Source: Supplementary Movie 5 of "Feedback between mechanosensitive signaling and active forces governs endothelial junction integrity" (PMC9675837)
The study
The authors combine a chemo-mechanical computer model with live imaging and electron microscopy of cultured human umbilical vein endothelial cells (HUVECs), to study how actomyosin contractility, actin polymerization and VE-cadherin adhesion relate to the state of cell-cell junctions.

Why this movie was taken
It is one of two movies of cells given Y-27632, an inhibitor of Rho-kinase (ROCK), which acts downstream of RhoA to promote myosin activity. Green is GFP-tagged VE-cadherin, the adhesion protein of endothelial junctions; red is LifeAct, a reporter of F-actin. Cells are on collagen-coated glass at 37 °C, filmed in a single spinning-disk confocal slice. There is one panel. Frames are 1 min apart, from 0 to 70 min on the printed clock. By the methods, the drug (50 µM) is added during a pause between the 9th and 10th frames, so the opening frames are before treatment; a "+Y27632" label is printed in the later part. Scale bar 10 µm.

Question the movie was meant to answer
Do VE-cadherin at the cell boundary, the actin cytoskeleton and the cell edge change after ROCK is inhibited, and if so how and when?

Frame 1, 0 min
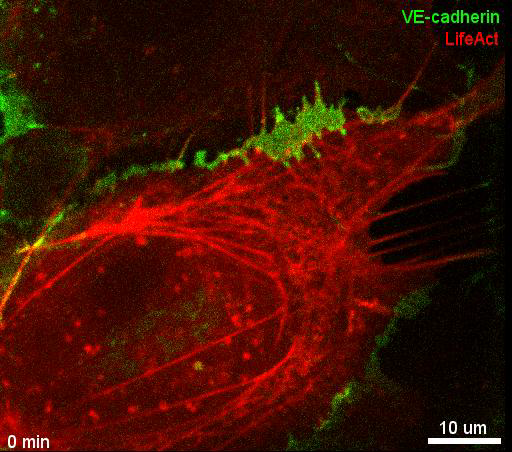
Endothelial cells line vessels as a sheet, sealed where VE-cadherin on one cell binds VE-cadherin on the next. Inside each cell, catenins couple VE-cadherin to actin, so the junction carries load. RhoA-ROCK signalling keeps myosin II active, and myosin pulls on bundled actin; Arp2/3-driven polymerization, generally promoted by Rac, instead pushes membrane outward so that neighbours overlap and form new bonds. Moderate tension can reinforce adhesion, but excess can tear it. Y-27632 will remove much of the ROCK-dependent pull, testing what that pull does to the junction.

This is the untreated state, and the central cell looks contractile. Its LifeAct-labelled stress fibres converge on a dense node near the upper junction and fan out beneath it, while others arc around the probable nuclear region. VE-cadherin is uneven along that junction: a thin, broken, kinked line in one stretch, and a plaque about 13 µm long with spikes pointing into both cells in another. The plaque probably marks overlapping membranes, the spikes sites where actin pulls or protrudes. Just beyond the plaque, the cells leave a hole of about 2 µm² that is darker than the dim neighbours, so it is probably a real intercellular gap. On the opposite flank the cell edge is concave, and thin actin fibres bridge a dark gap toward faint VE-cadherin, suggesting the cell has pulled back while staying tethered. The neighbours' dim LifeAct probably reflects low expression, so their actin is hard to judge.

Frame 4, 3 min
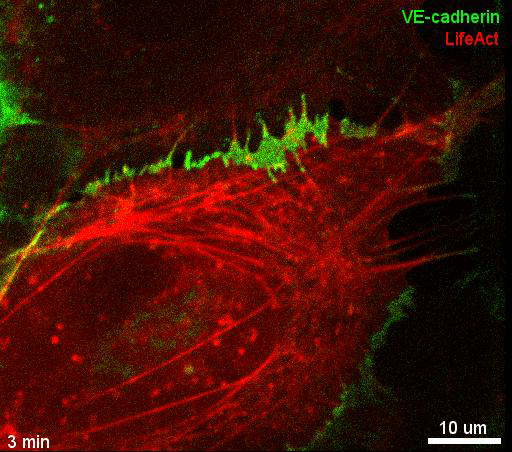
Both cell edge and junction are already remodelling before the drug, so this is the baseline against which ROCK inhibition must be judged. On the concave flank the central cell is re-advancing: a thin, LifeAct-positive sheet fills in between the tethers, its front gaining roughly 4-5 µm on the tether tips, mostly in the last two minutes. That speed fits polymerization-driven protrusion, probably Arp2/3-based, using the old tethers as tracks. The upper tethers, straight before, now bow, perhaps because they carry less tension.

At the upper junction the VE-cadherin plaque shrinks and becomes deeply notched, leaving more distinct spikes, several on LifeAct-positive fibres. The overlap is probably narrowing while adhesion persists where actin anchors it; the breaks in the junction remain open. The dense actin node loosens and the arc beside the nucleus fades, though a focus shift could contribute to that. Thus one cell protrudes at one border while losing overlap at another, with myosin activity still uninhibited.

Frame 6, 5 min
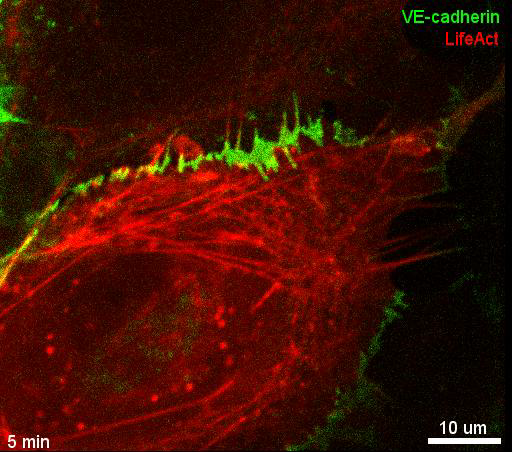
The central cell, still untreated, now probably pushes membrane through weak points in its upper junction. Within the last minute, rounded LifeAct-rich lobes appear on both sides of the main break in VE-cadherin and reach about 3 µm past it toward the neighbour. Their brightness suggests they belong to the central cell. Their speed, shape and position fit junction-associated intermittent lamellipodia, which in other HUVEC studies form by Arp2/3-driven polymerization where VE-cadherin is sparse, and lay down new adhesion as membranes overlap. No VE-cadherin fills these lobes yet, so the repair is only a possibility. F-actin also builds up along the broken stretch beside them.

Meanwhile, the dense actin node spreads into thinner strands, and the long fibre crossing the cell shrinks to a short remnant. Local loss of tension could favour protrusion, but a focus change could also hide fibres. Advance of the concave flank has largely slowed, and the spiked plaque persists.

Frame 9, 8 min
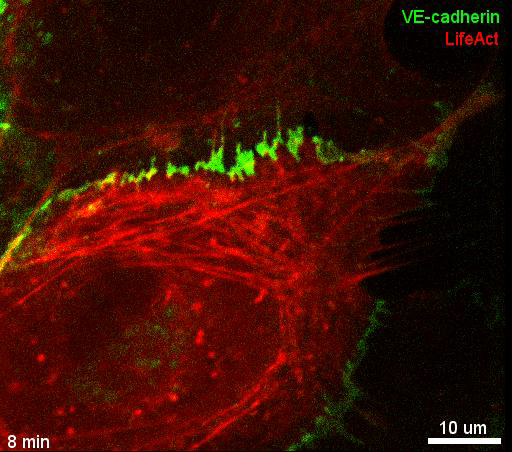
The junction approaches treatment already fragmenting. The LifeAct-rich lobes at the break largely collapse within one minute; a smaller patch flares on the neighbour's side at 7 min and is fading again by 8 min. They leave no lasting VE-cadherin bridge and the break persists, so this protrusion probably did not repair it.

The VE-cadherin plaque now splits stepwise. Its spiked end separates from the main body by 6 min and the gap widens, then by 8 min the body itself has divided into two dense clusters. The long spike into the central cell is lost, while thin spikes toward the neighbour remain. The small hole beyond the plaque also stays open. Probably the overlap is shrinking and VE-cadherin is being drawn into clusters under uneven pull; internalization could also contribute.

Stress fibres still run beneath the junction, consistent with sustained contractility, though the short remnant shrinks further. The concave flank shows no renewed advance, as most of its displacement is shared by the whole field.

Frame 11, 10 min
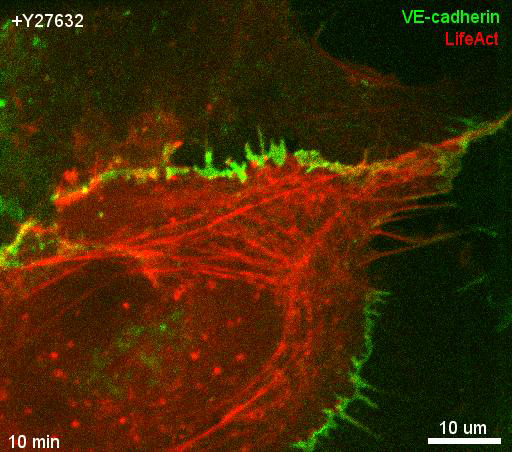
The central cell loses part of its junction-associated F-actin bundling across the treatment pause, as expected if ROCK inhibition relaxes myosin and destabilizes stress fibres. The 9 min frame still closely matches the untreated cell, so the pause falls between 9 and 10 min. Straight bundles within about 5 µm of the upper junction fall to roughly half, leaving diffuse LifeAct there, but their density across the cell as a whole hardly changes, so disassembly is at first local and partial. The pause's length is unknown, and raised background makes intensity comparisons unsafe.

The junction has not healed. The VE-cadherin line's far end is now interrupted by a notch, with a VE-cadherin loop beyond it, suggesting local separation. The plaque is thinner, but spikes remain and the small hole beside it stays open. Dim LifeAct lobes spread over the neighbour near the broken stretch, where protrusion had already resumed by 9 min, so the drug cannot be credited with starting it. On the concave flank, tethers persist, some bent or converging, probably under altered tension.

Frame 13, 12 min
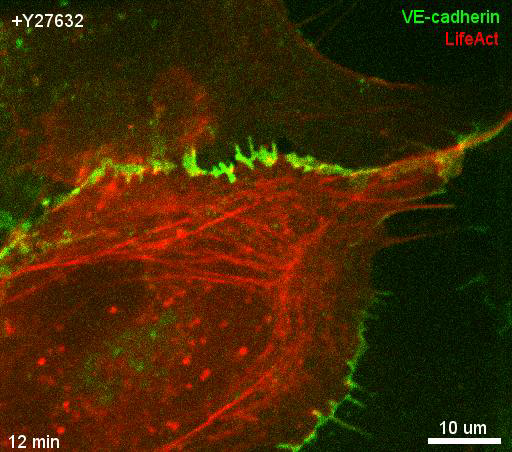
With ROCK inhibited, the central cell, judging by the brighter LifeAct, spreads a broad sheet over its neighbour along the broken junction, so protrusion is probably gaining on pull. By 11 min the dim lobes have merged into one sheet reaching about 10-11 µm past the junction, with bright F-actin at its lateral edge. By 12 min that edge has faded, though one lobe still extends. This fits Arp2/3-driven polymerization meeting less counter-pull from myosin, but similar, smaller lobes formed before the drug, and the sheet spreads while most deeper stress fibres still stand.

This time some adhesion may follow. Faint VE-cadherin appears within the sheet, and between 11 and 12 min the notch at the line's far end narrows as the cell advances and VE-cadherin runs along the new edge. Repair is incomplete: a small gap remains there, the hole beside the plaque persists, and so do the plaque's spikes.

The upper stress fibre shortens and the arc beside the nucleus weakens, consistent with loss of tension beginning to reach the deeper bundles. On the concave flank, membrane fills in between tether bases while their tips stay put.

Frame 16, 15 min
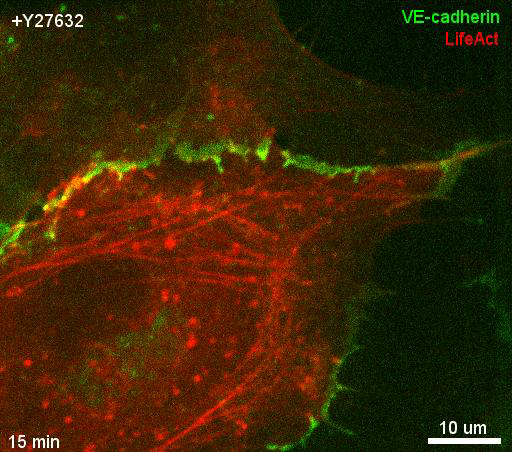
The junction is now reorganizing from pulled-apart clusters into a more continuous adhesion, as expected if protrusion rebuilds overlap while myosin's pull stays low. At 13 min the VE-cadherin plaque is still split and spiked. By 14 min its spikes toward the neighbour shorten, and by 15 min its clusters merge into a broader, dimmer band, leaving one clear spike into the central cell. VE-cadherin is probably redistributing along the contact, though some loss or a focus change could also dim it.

The protruding LifeAct patch shifts from the broken stretch to above the plaque, and the dark hollow there closes, suggesting that protrusion preceded the merger. The intercellular hole at the plaque's end shrinks from about 2 µm² to a trace by 15 min, and a small gap remains at the line's far end. There, a burst of F-actin at 14 min leaves a thicker, LifeAct-rich junction by 15 min.

Stress fibres thin but persist. On the concave flank, a thin sheet fills the space between the upper tethers, gaining about 5-6 µm relative to the cell interior, so the gap they bridged largely closes there. The lower flank slips back about 2 µm, partly with the interior, so relaxation has not produced advance everywhere.

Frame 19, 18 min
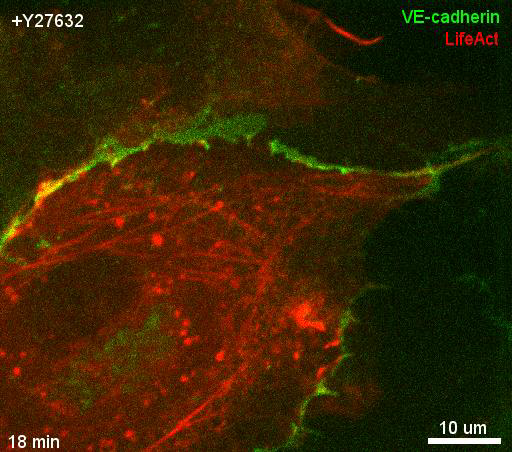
The central cell's adhesion is now widening from a spiked line into a broad overlap as its stress fibres give way, the likely result of protrusion continuing under weak myosin pull. The VE-cadherin plaque fills out smoothly to about 15 by 3 µm, and its spike into the cell shrinks to a stub. Above it, a LifeAct-positive sheet spreads over the neighbour at 16 min and reaches the intercellular hole beside the plaque. By 17 min the hole is no longer dark, so membrane has covered it, but VE-cadherin does not yet bridge it, which suggests that protrusion closes the gap before adhesion does. The broken stretch sharpens into a line, and its far-end gap also closes by 18 min.

Protrusion also appears elsewhere. A thin lobe reaches about 4 µm past the concave flank's VE-cadherin-marked edge at 17 min, then fades as a fainter one appears below, while F-actin builds up just behind. A bright F-actin arc forms at the neighbour's free edge, probably a ruffle, though which cell owns it is unclear.

Meanwhile, the stress-fibre arc beside the nucleus fragments and the other bundles fade. Straight bundles fall to roughly half their 14 min density by 18 min, the steepest loss so far and consistent with deepening relaxation.

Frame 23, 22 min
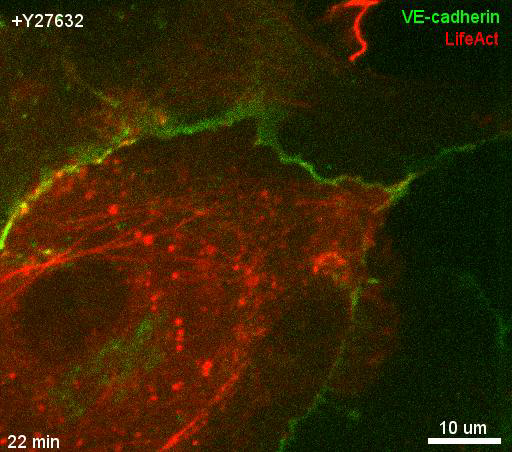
The central cell now seals its last obvious junctional gap with VE-cadherin and straightens its concave flank, as expected when pull weakens but protrusion continues. VE-cadherin starts across the gap beside the plaque at 20 min and bridges it at 21 min, a few minutes after membrane had covered the hole there; by 22 min a continuous line runs to the corner at the concave flank. A broad VE-cadherin patch now lies over the former hole and begins to extend up between the two upper neighbours, so the hole probably sat at a three-cell corner. The plaque narrows along much of its length and its spikes disappear. In other HUVECs, ROCK inhibition likewise shifts junctions from discontinuous to linear (PMC2845098). The line beyond turns wavy, suggesting a slack junction.

On the flank, an F-actin cluster grows to 20 min, then shrinks to an arc, perhaps a dorsal ruffle. A small lobe appears beside it at 20 min, and by 22 min a thin sheet reaches about 7 µm past the VE-cadherin line, which loses most of its spikes and dims. Whether this sheet covers a neighbour or bare substrate is unclear. The flank's corner also slips inward about 4-5 µm, so advance alone did not remove the concavity.

Central stress fibres break into puncta, while bundles beside the nucleus and lower down survive, so some contractility may remain.

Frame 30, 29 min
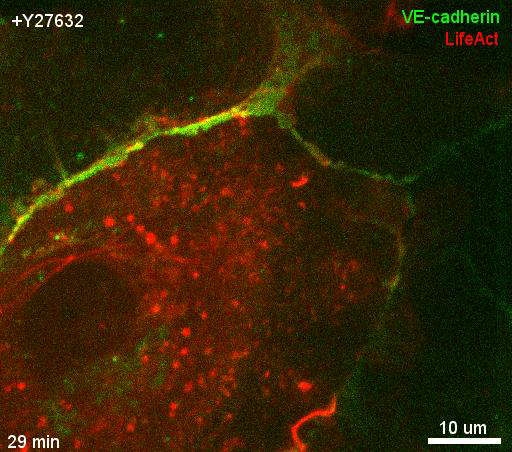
The central cell is shifting its F-actin from contractile cables to the junction, consistent with low myosin pull and continued polymerization. The lower stress bundle disappears by 24 min and most others dissolve into puncta and short rods, though a weak arc survives beside the nucleus. Along the upper junction, VE-cadherin becomes one nearly continuous, smooth band. From 27 min, LifeAct lines up along it, partly on the neighbour's side, most strongly at 29 min. This probably forms a junction-parallel actin belt, which in other endothelial work supports stable adhesion.

At the three-cell corner, VE-cadherin spreads into a broad patch running between the two neighbours, with LifeAct at its margins, suggesting growing overlap. The wavy line straightens by 27 min, so any slack was temporary; spreading may have taken it up.

The concave flank bulges outward: its faint VE-cadherin edge advances about 4-6 µm, into the area the thin sheet had covered, as if protrusion came first and adhesion followed. Lower down, a bright F-actin ridge, probably a ruffle, forms within the last minute.

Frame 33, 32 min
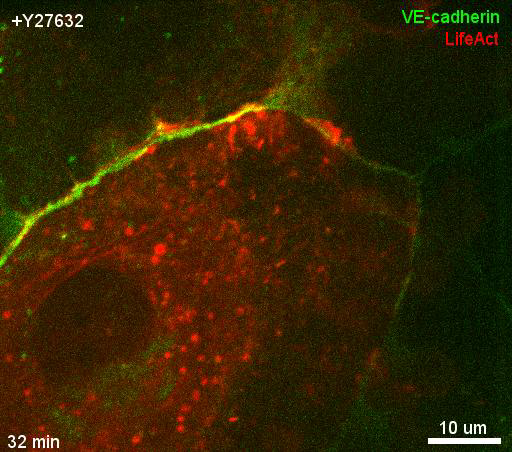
The central cell now carries short-lived bursts of F-actin while its junction stays sealed, as expected if polymerization runs with little ROCK-dependent pull. The ruffle on the lower flank lengthens and folds at 30 min, breaks into two streaks by 31 min and vanishes by 32 min, too fast for a stable contractile bundle. A second patch appears about 7 µm beneath the upper junction at 30 min, grows, and lies just under it by 32 min as short curved rods, probably a travelling actin wave or dorsal ruffle. Near the three-cell corner, F-actin flares along the junction and ends as a lobe on the neighbour's side.

The VE-cadherin band narrows modestly to a thin, continuous line. At the three-cell corner its kink smooths and the VE-cadherin patch dips slightly to 31 min, then is as bright as before and somewhat wider at 32 min, so this overlap is being maintained. The flank straightens, but most of its 2 µm outward shift is shared by the cell interior. The arc beside the nucleus persists weakly.

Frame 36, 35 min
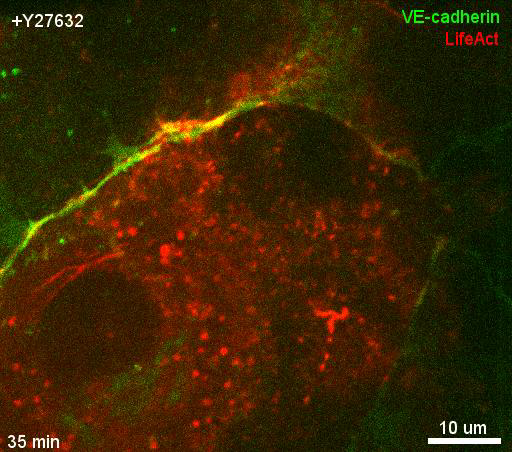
The central cell keeps spreading past its former border while repeatedly building and dismantling F-actin, as expected when polymerization meets little ROCK-dependent pull. Beneath the upper junction, the curved rods nearly vanish by 33 min, a folded, ring-like structure about 7 µm across flares at 34 min, and it is gone by 35 min. Recurrence in one place favours dorsal ruffles over the travelling wave suggested earlier. A LifeAct-poor zone widens there, perhaps because the actin is disassembled or out of focus. A Y-shaped structure appears nearer the flank by 35 min.

The concave flank and the edge near the three-cell corner move out about 3-4 µm, of which only about 1 µm is shared with the interior. VE-cadherin fades where the flank bends, leaving a gap of several micrometres by 35 min; adhesion may lag spreading or leave focus. Along the upper junction VE-cadherin stays continuous, and LifeAct thickens beside it and appears over the neighbours near the corner, suggesting renewed overlap. Fibres beside the nucleus sharpen, so some bundles survive.

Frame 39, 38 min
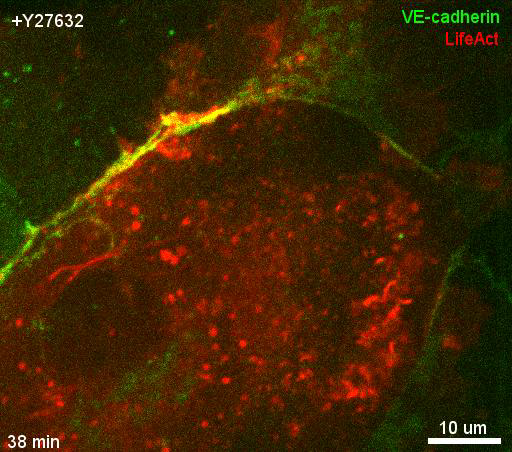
The central cell has moved its most active F-actin to the spreading flank, as expected if polymerization there meets little myosin pull. The Y-shaped structure shrinks to a fragment by 36 min while a compact cluster flares near the flank. By 37 min a fan and separate rods appear, and by 38 min short, curved rods form a zone about 20 µm long behind the edge. Their minute-scale turnover fits dorsal ruffles rather than rebuilt stress fibres. The VE-cadherin-marked flank moves out another 2-3 µm, only partly shared with the interior, and faint LifeAct lies beyond it. The gap of about 10 µm in VE-cadherin persists, so any adhesion there still lags or is out of focus.

Along the upper junction, a LifeAct-rimmed lobe spreads over the neighbour at 36 min, ruffles at 37 min and fades to a diffuse sheet. VE-cadherin stays continuous but broadens and splits into parallel strands, with a loose mesh at the three-cell corner. In other endothelial work such meshes mark overlapping membranes, so overlap is probably growing again. The arc beside the nucleus persists.

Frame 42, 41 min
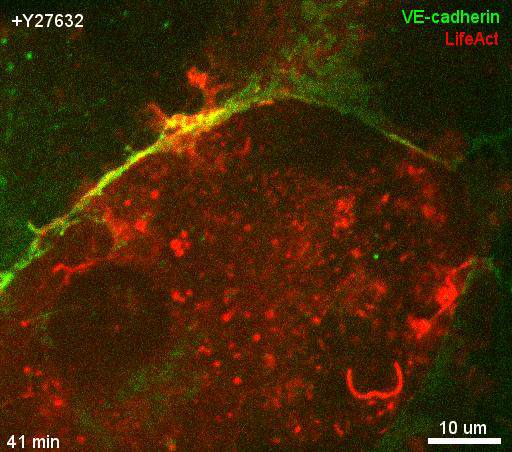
The central cell's F-actin condenses into larger but still short-lived structures, as expected if polymerization stays vigorous while ROCK is inhibited. The rods behind the flank give way to star-shaped clusters at 39 min and one angular cluster about 8 µm across at 40 min. By 41 min that is gone; a smooth U-shaped ribbon about 7 µm wide stands lower down, probably the rim of a dorsal ruffle or macropinocytic cup. Another cluster sends strands to the VE-cadherin-marked edge, perhaps briefly linking this activity to the border. That edge shifts about 2 µm, much of it shared with the interior, and the VE-cadherin gap persists.

Over the upper neighbour, the diffuse sheet is replaced by a LifeAct-rich projection that reaches about 5 µm and forks by 41 min, still without clear VE-cadherin. The junction's parallel strands largely merge into one continuous line, although the corner mesh remains, so overlap narrows locally. The fibre beside the nucleus shortens, consistent with further loss of bundled actin.

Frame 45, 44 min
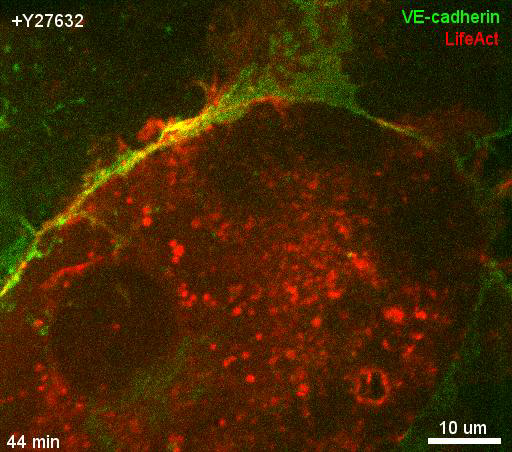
The central cell is probably widening its overlap again, as expected when protrusion continues under weak myosin pull. At the three-cell corner, VE-cadherin fills from a loose mesh into a broad, denser sheet whose far part stays reticular, and the band alongside broadens on the neighbour's side. The forked projection shrinks to short spikes. Beyond the corner, F-actin flares along the junction at 42 min, then gives way to a dim sheet over the neighbour.

The lower flank advances another 2-3 µm, more than the interior shifts. Faint, broken VE-cadherin now crosses much of its former gap, consistent with adhesion lagging behind spreading, though focus could contribute.

The U-shaped ribbon is replaced by a faint ring at 42 min, which brightens and persists at about 5 µm across. This favours a closing dorsal ruffle or macropinocytic cup, but uptake is not shown. Nearby clusters fold into loops and ribbons, then break up, while a curved fibre beside the nucleus survives, so bundled actin is not entirely lost.

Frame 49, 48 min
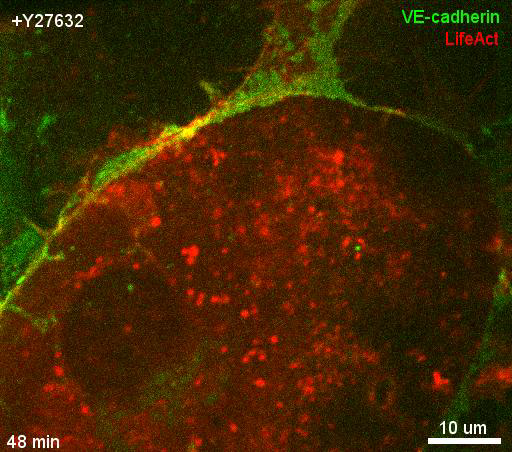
The central cell keeps building junctional overlap while its last bundled actin beside the nucleus breaks up, as expected when protrusion persists without ROCK-dependent pull. Along the upper junction, loose VE-cadherin strands fill in stepwise into a smooth plaque about 10 by 3 µm, and the corner sheet grows denser. A LifeAct flare beneath the junction peaks at 46 min, then F-actin appears about 9 µm further along by 48 min, perhaps a travelling wave feeding protrusion beside the plaque. The short spike over the neighbour now carries VE-cadherin, suggesting adhesion followed actin there.

Beside the nucleus, the surviving fibre splits into puncta. The LifeAct ring near the lower flank contracts and distorts from about 5 µm to 3 by 4.5 µm and dims by 48 min, but it keeps a dark centre, so it could be a slowly narrowing dorsal ruffle or an actin-coated macropinosome; closure is not shown. An internal VE-cadherin dot persists near F-actin puncta, possibly an endocytic vesicle.

Repair of the flank was not secure: little VE-cadherin bridges its upper gap now, and its outward shift of about 2 µm is mostly shared with the interior. F-actin also flares beyond its lower edge, though its owner is unclear.

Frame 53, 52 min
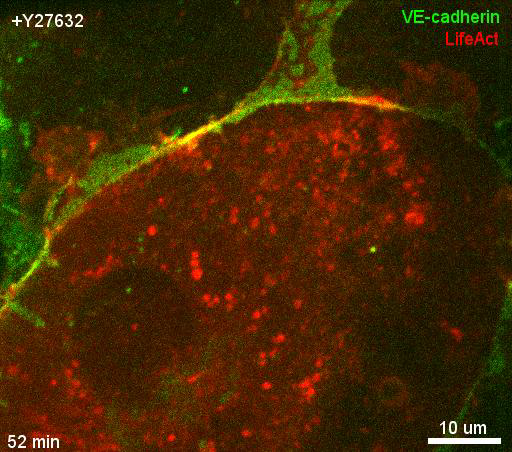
The central cell is probably feeding bursts of F-actin into fresh overlap at two border sites, as expected when polymerization runs under weak myosin pull. LifeAct-rich patches beneath the plaque at 48-49 min disappear as a sheet emerges over the neighbour at 50 min, then spreads along the plaque to about 10 µm wide. A ruffle flares below the three-cell corner at 50 min and shrinks to a small ring at 51 min, while F-actin builds along the nearby junction and a second sheet of similar width appears beyond it by 52 min. This order supports the travelling-wave idea, though separate bursts remain possible.

The plaque becomes smoother and wider, but VE-cadherin has not filled the new sheets. The VE-cadherin spike, earlier read as adhesion following actin, did not last: it shortens, leaving a free dot over the neighbour from 50 min, possibly a vesicle.

Near the lower flank, the older LifeAct ring stays open and widens again from about 3.5 to 4.7 µm as it dims, so it is not simply a cup closing within minutes. Only puncta remain beside the nucleus, so contractile bundles have not recovered. The flank barely advances and stays incompletely bridged.

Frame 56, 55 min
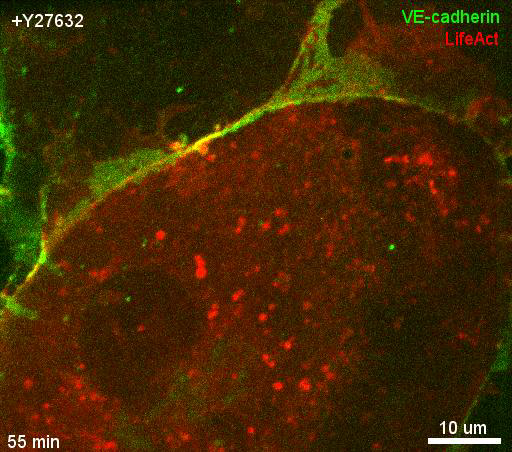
The central cell appears to convert a burst of F-actin into new adhesion, another clear sequence of protrusion first and VE-cadherin second. Just beyond the three-cell corner, LifeAct flares along the junction and over the neighbour at 53 min. It spreads outward at 54 min as VE-cadherin fills the area behind it, and by 55 min VE-cadherin covers about 10 by 6 µm while junctional LifeAct dims. Probably Arp2/3-driven membrane overlap lets VE-cadherin bind in trans across a new contact, much as junction-associated lamellipodia leave VE-cadherin plaques where cells overlap (PMC7815704).

Not every protrusion succeeds: the sheet beside the older plaque fades by 54-55 min without filling with VE-cadherin.

Beneath the corner, a LifeAct ring at 52 min gives way to a dark, round vacuole about 1.5 µm across that persists. This is compatible with macropinocytosis, though fluid uptake is untested. The larger ring near the lower flank stays open at about 5 µm and dims to 54 min, then is lost by 55 min, by disassembly or by leaving focus. Near the corner, puncta condense into an arc at 54 min, then break into rods. Stress fibres do not return, and the flank shifts little beyond the interior.

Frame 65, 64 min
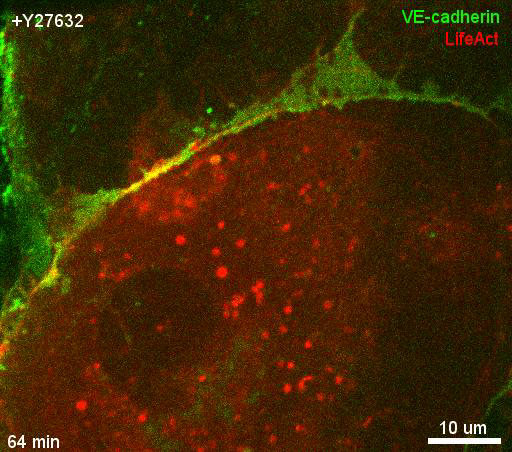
The central cell is turning over its overlap, gaining adhesion in one stretch while losing it in others, so low myosin pull favours overlap without fixing it in place. LifeAct lobes appear over the neighbour at 56-58 min and a sheet about 10 µm wide forms by 59 min. As it fades, VE-cadherin broadens into a band along the junction behind it by 61-64 min, supporting the protrusion-first sequence seen before.

Meanwhile, the older plaque narrows from its corner-facing end until that stretch is a thin line with a short spike. At 63 min F-actin flares on both sides of this line, with a sheet about 7 µm wide over the neighbour, and by 64 min it spreads further inside the central cell. Beyond the three-cell corner, VE-cadherin first extends along the border, then retracts to a thin, spiky line, so the overlap gained by 55 min was partly temporary.

A round body positive for both markers separates from the junction by 58 min and persists inside the cell, possibly internalized VE-cadherin. An F-actin cluster flares near the far flank at 60-61 min and disperses. Actin puncta remain but stress fibres do not return, and the flank's shift is mostly shared by the interior.

